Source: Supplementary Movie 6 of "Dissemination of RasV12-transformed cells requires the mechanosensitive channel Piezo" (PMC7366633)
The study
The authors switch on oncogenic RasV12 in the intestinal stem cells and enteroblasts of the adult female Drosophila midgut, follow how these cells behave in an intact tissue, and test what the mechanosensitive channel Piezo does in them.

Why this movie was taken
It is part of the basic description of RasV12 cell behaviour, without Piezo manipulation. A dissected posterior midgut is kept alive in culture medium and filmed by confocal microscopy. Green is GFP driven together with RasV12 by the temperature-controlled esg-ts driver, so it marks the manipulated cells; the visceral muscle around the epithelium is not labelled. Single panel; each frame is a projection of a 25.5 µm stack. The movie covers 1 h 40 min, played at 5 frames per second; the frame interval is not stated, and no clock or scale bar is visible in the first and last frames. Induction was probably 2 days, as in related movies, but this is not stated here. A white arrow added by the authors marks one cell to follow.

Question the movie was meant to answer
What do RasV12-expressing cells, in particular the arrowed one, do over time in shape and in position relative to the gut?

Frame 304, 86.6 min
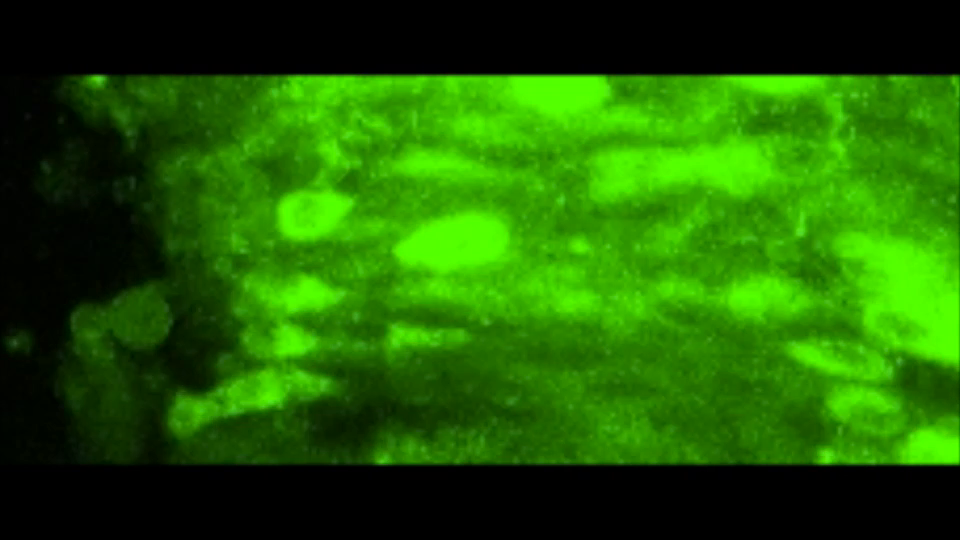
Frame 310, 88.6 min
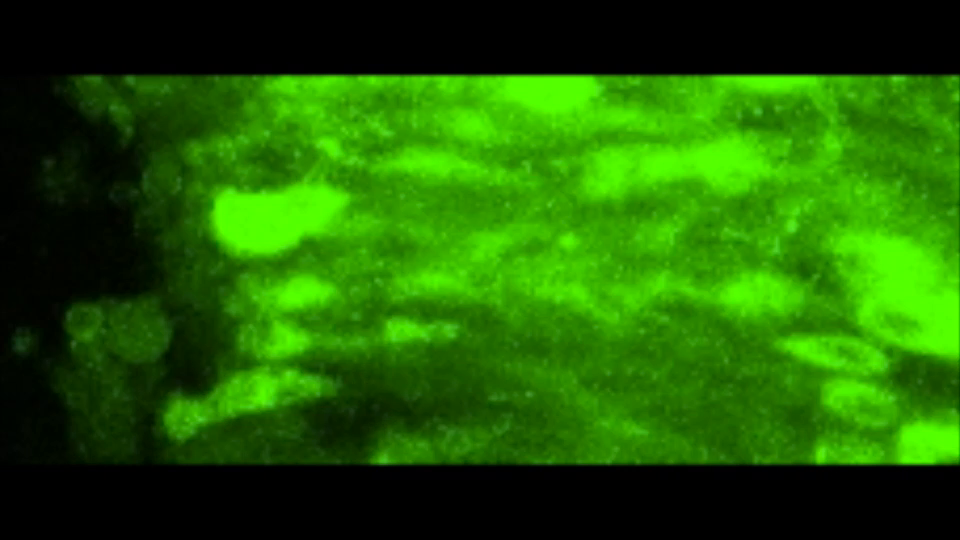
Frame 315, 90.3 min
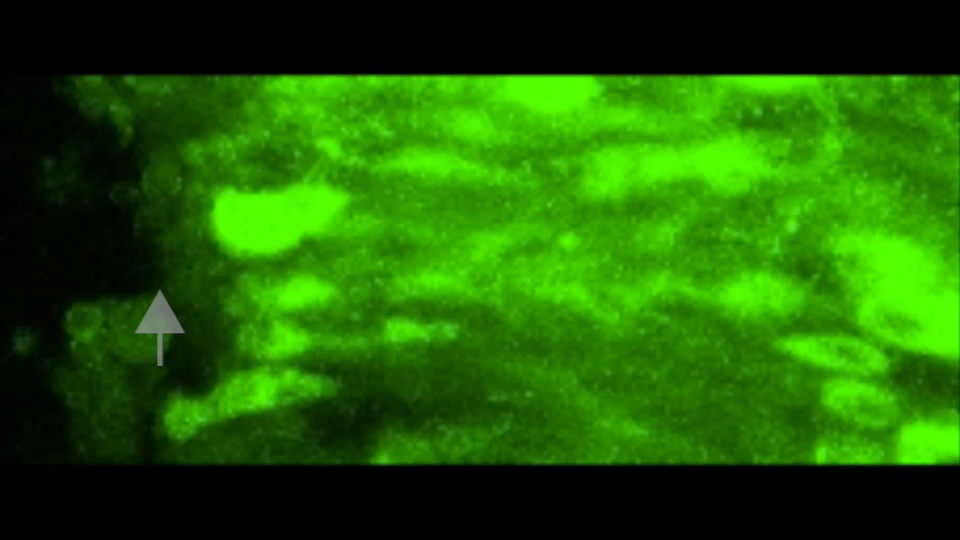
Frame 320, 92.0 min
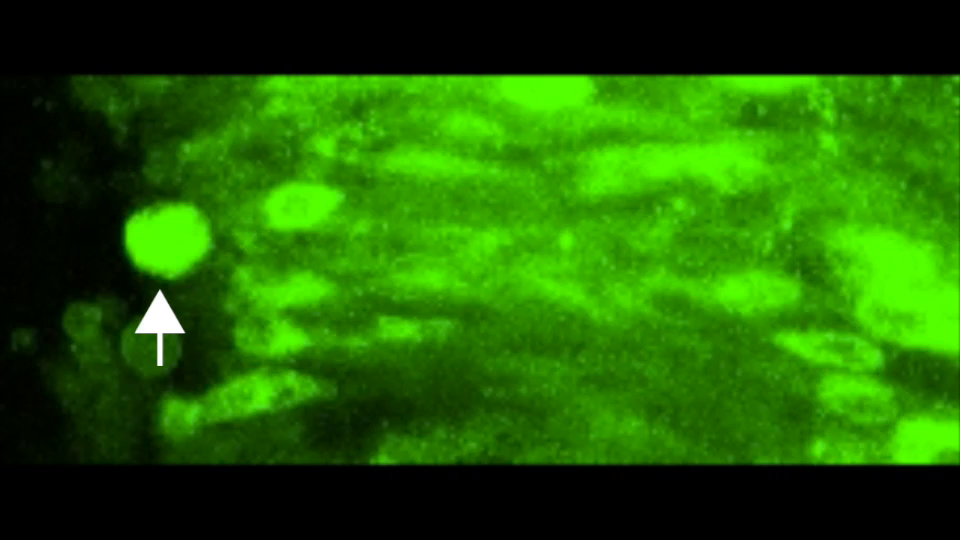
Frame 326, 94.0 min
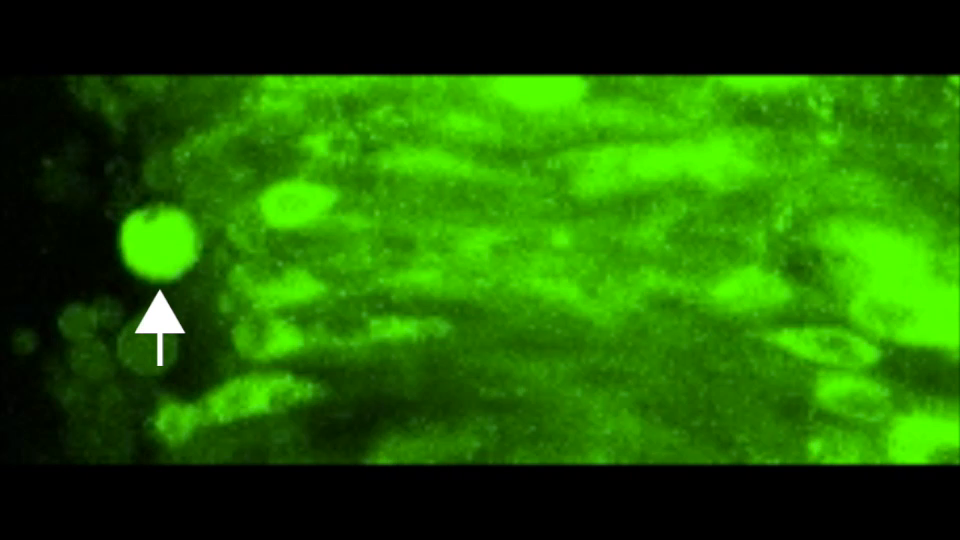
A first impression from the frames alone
The whole cell passes a neighbour and leaves in two recorded steps without displacing the neighbour, pinching or visibly leaving large pieces. Seen: after advancing about a quarter of its length per recorded image, the cell lunges to overlap the teardrop cell. One image later it is clear of the margin, and it then stops almost at once. The teardrop cell barely shifts. No hourglass or narrow neck is recorded, and the final sphere has roughly the same projected area as the earlier lens. Known: cells that squeeze through small pores are usually slowed by their nucleus and are often caught in a constricted shape. Inference: the cell probably passed above or below its neighbour in a pre-existing low-resistance space, or was released after being held. Slow boring through intact wall fits less well. Burst-like exit, driven by pressure or stored tension, is the main alternative to crawling.

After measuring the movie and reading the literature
Gut tumour cell escapes abruptly within four minutes
In one filmed fly gut, one cancer-like cell that had been creeping along the wall moved about 38 micrometres within two minutes, left its neighbour almost in place and came to rest outside the gut: the exit the authors call slipping, now with its abruptness measured but its cause untested.

What decides the mechanism cannot be tested here: the movie is a saturated one-channel projection at 2 min per image, with no muscle label, and it holds one exit. What follows is one cell in one gut.

The first reader saw a real event. The arrowed RasV12 cell becomes a smooth lens lying across the gut for about 14 min before it leaves. For most of the film it moves with the tissue; in its last 12 min it gains 1-2 um/min over the drift. Then, between two recorded images, it moves about 38 um, in the next 16 um, and is outside; after that it only follows the tissue. The paper's own time stamps fix the interval at 2 min. A relocation detector flags only these two steps.

Three details need correcting. The cell abuts the teardrop rather than clearly overlapping it. Its projected area falls 20-29% as the lens rounds up. The missing neck is weak evidence, because a constriction under 2 min would not be recorded. What holds is the passive neighbour: its own shift at the lunge is about 0.4 um. Even so, the gap beside it, unchanged to within 3 px at the lunge, widens by 1-2 um one image later.

I looked for recoil behind the cell. Tissue below the vacated site moves up by more than tissue above, the largest difference of 23 steps, but the whole field also moves up 4 px at that step, more than in the other 8 steps mapped. That weakens recoil and leaves room for a muscle squeeze.

I still favour sudden release through an already weakened route (about 50%). A cell already outside and sliding off the curved surface (28%) and a squeeze by the muscle (14%) are not excluded. Seen: the jump, the rest, the rounding and the quiet neighbour. Untested: holding, route and force.

The source paper names this event. Cells 'could also slip out of the tissue without significant blebbing' through a vesicle-rich region, and its Discussion speaks of compromised integrity (Supplementary Fig. 7). The low-resistance reading is therefore the authors' own. Their stills skip the images just before and after the abutting image; I found no speed or neighbour measurement in the passages read. None of four other movies gave a confirmed second lunge, although 11 flags in Movie 3 remain unchecked. In zebrafish, KRas cells leave by pinching off their apex instead. What is left as new is the timing of one known event.

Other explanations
1. The cell was already outside the muscle and slid or rolled off the curved gut (about 28%). For: smooth bright lens over the tissue for about 14 min, gliding tissue, no dark hole left. Against: it came to rest close to the margin rather than floating away. The projection cannot exclude it.
2. Muscle twitch or squeeze expelled it (about 14%). For: the whole-field median shifts up 4 px (0.7 um) at exactly this step, the largest vertical median of 9 mapped. Against: small, horizontal drift unchanged, and similar shifts on the right side (-3 to -4 px) occur at other steps without a lunge. A twitch that reversed within 2 min would be missed.
3. Fast amoeboid or bleb-driven crawling (about 5%). The paper favours blebbing in general but says this cell did not bleb significantly. Blebs under 2 min would be missed.
4. Identity swap (about 2%): one loss and one gain of matching area (125 and 122 um2) argue against.
5. Splice or display artefact (<1%): tissue is continuous and the paper's stamps agree.

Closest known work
Nearest: PMC7366633 (opened, source): the same cell and the same 'slipping' without blebbing through a compromised region. Left as new: only the kinetics of this one event, the small neighbour displacement and the rounding.
PMC8664939 (opened, passages): zebrafish KRasV12 basal extrusion by a constricting actin ring that pinches off the apex; no neck is recorded here.
PMC6534551 (opened, passages): fly Apc-Ras-Snail gut tumours breach the basal lamina and migrate collectively; live imaging left for future work.
PMC12555851 (opened, passages): RasV12 collective delamination in the fly eye disc; live imaging of basal events still required.
PMC7210301 and PMC10605924: abstracts only, not opened; Ras-driven basal extrusion in the fly accessory gland, and long protrusions through basement membrane.
Searches: checks. No burst-like exit of a Ras cell from the fly gut was found; searches are limited.

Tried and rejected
Tissue closure behind the cell, which I first read as recoil, is downgraded: much of the vertical shift is field-wide at that step and it was chosen after looking. A first detector with optical flow returned no output. A faster one without alignment gave 381 tissue-motion hits in Movie 3 and did not finish the others; local alignment recovers the known event and gives 0 hits in Movies 2 and 7, but 11 unchecked flags in Movie 3. GFP amount before and after cannot be compared: interior saturated (mean 254 in both) and background 168 versus about 50. The 'hole left behind' test is uninformative because haze fills the site. Edge sharpness as a depth proxy is confounded by background.

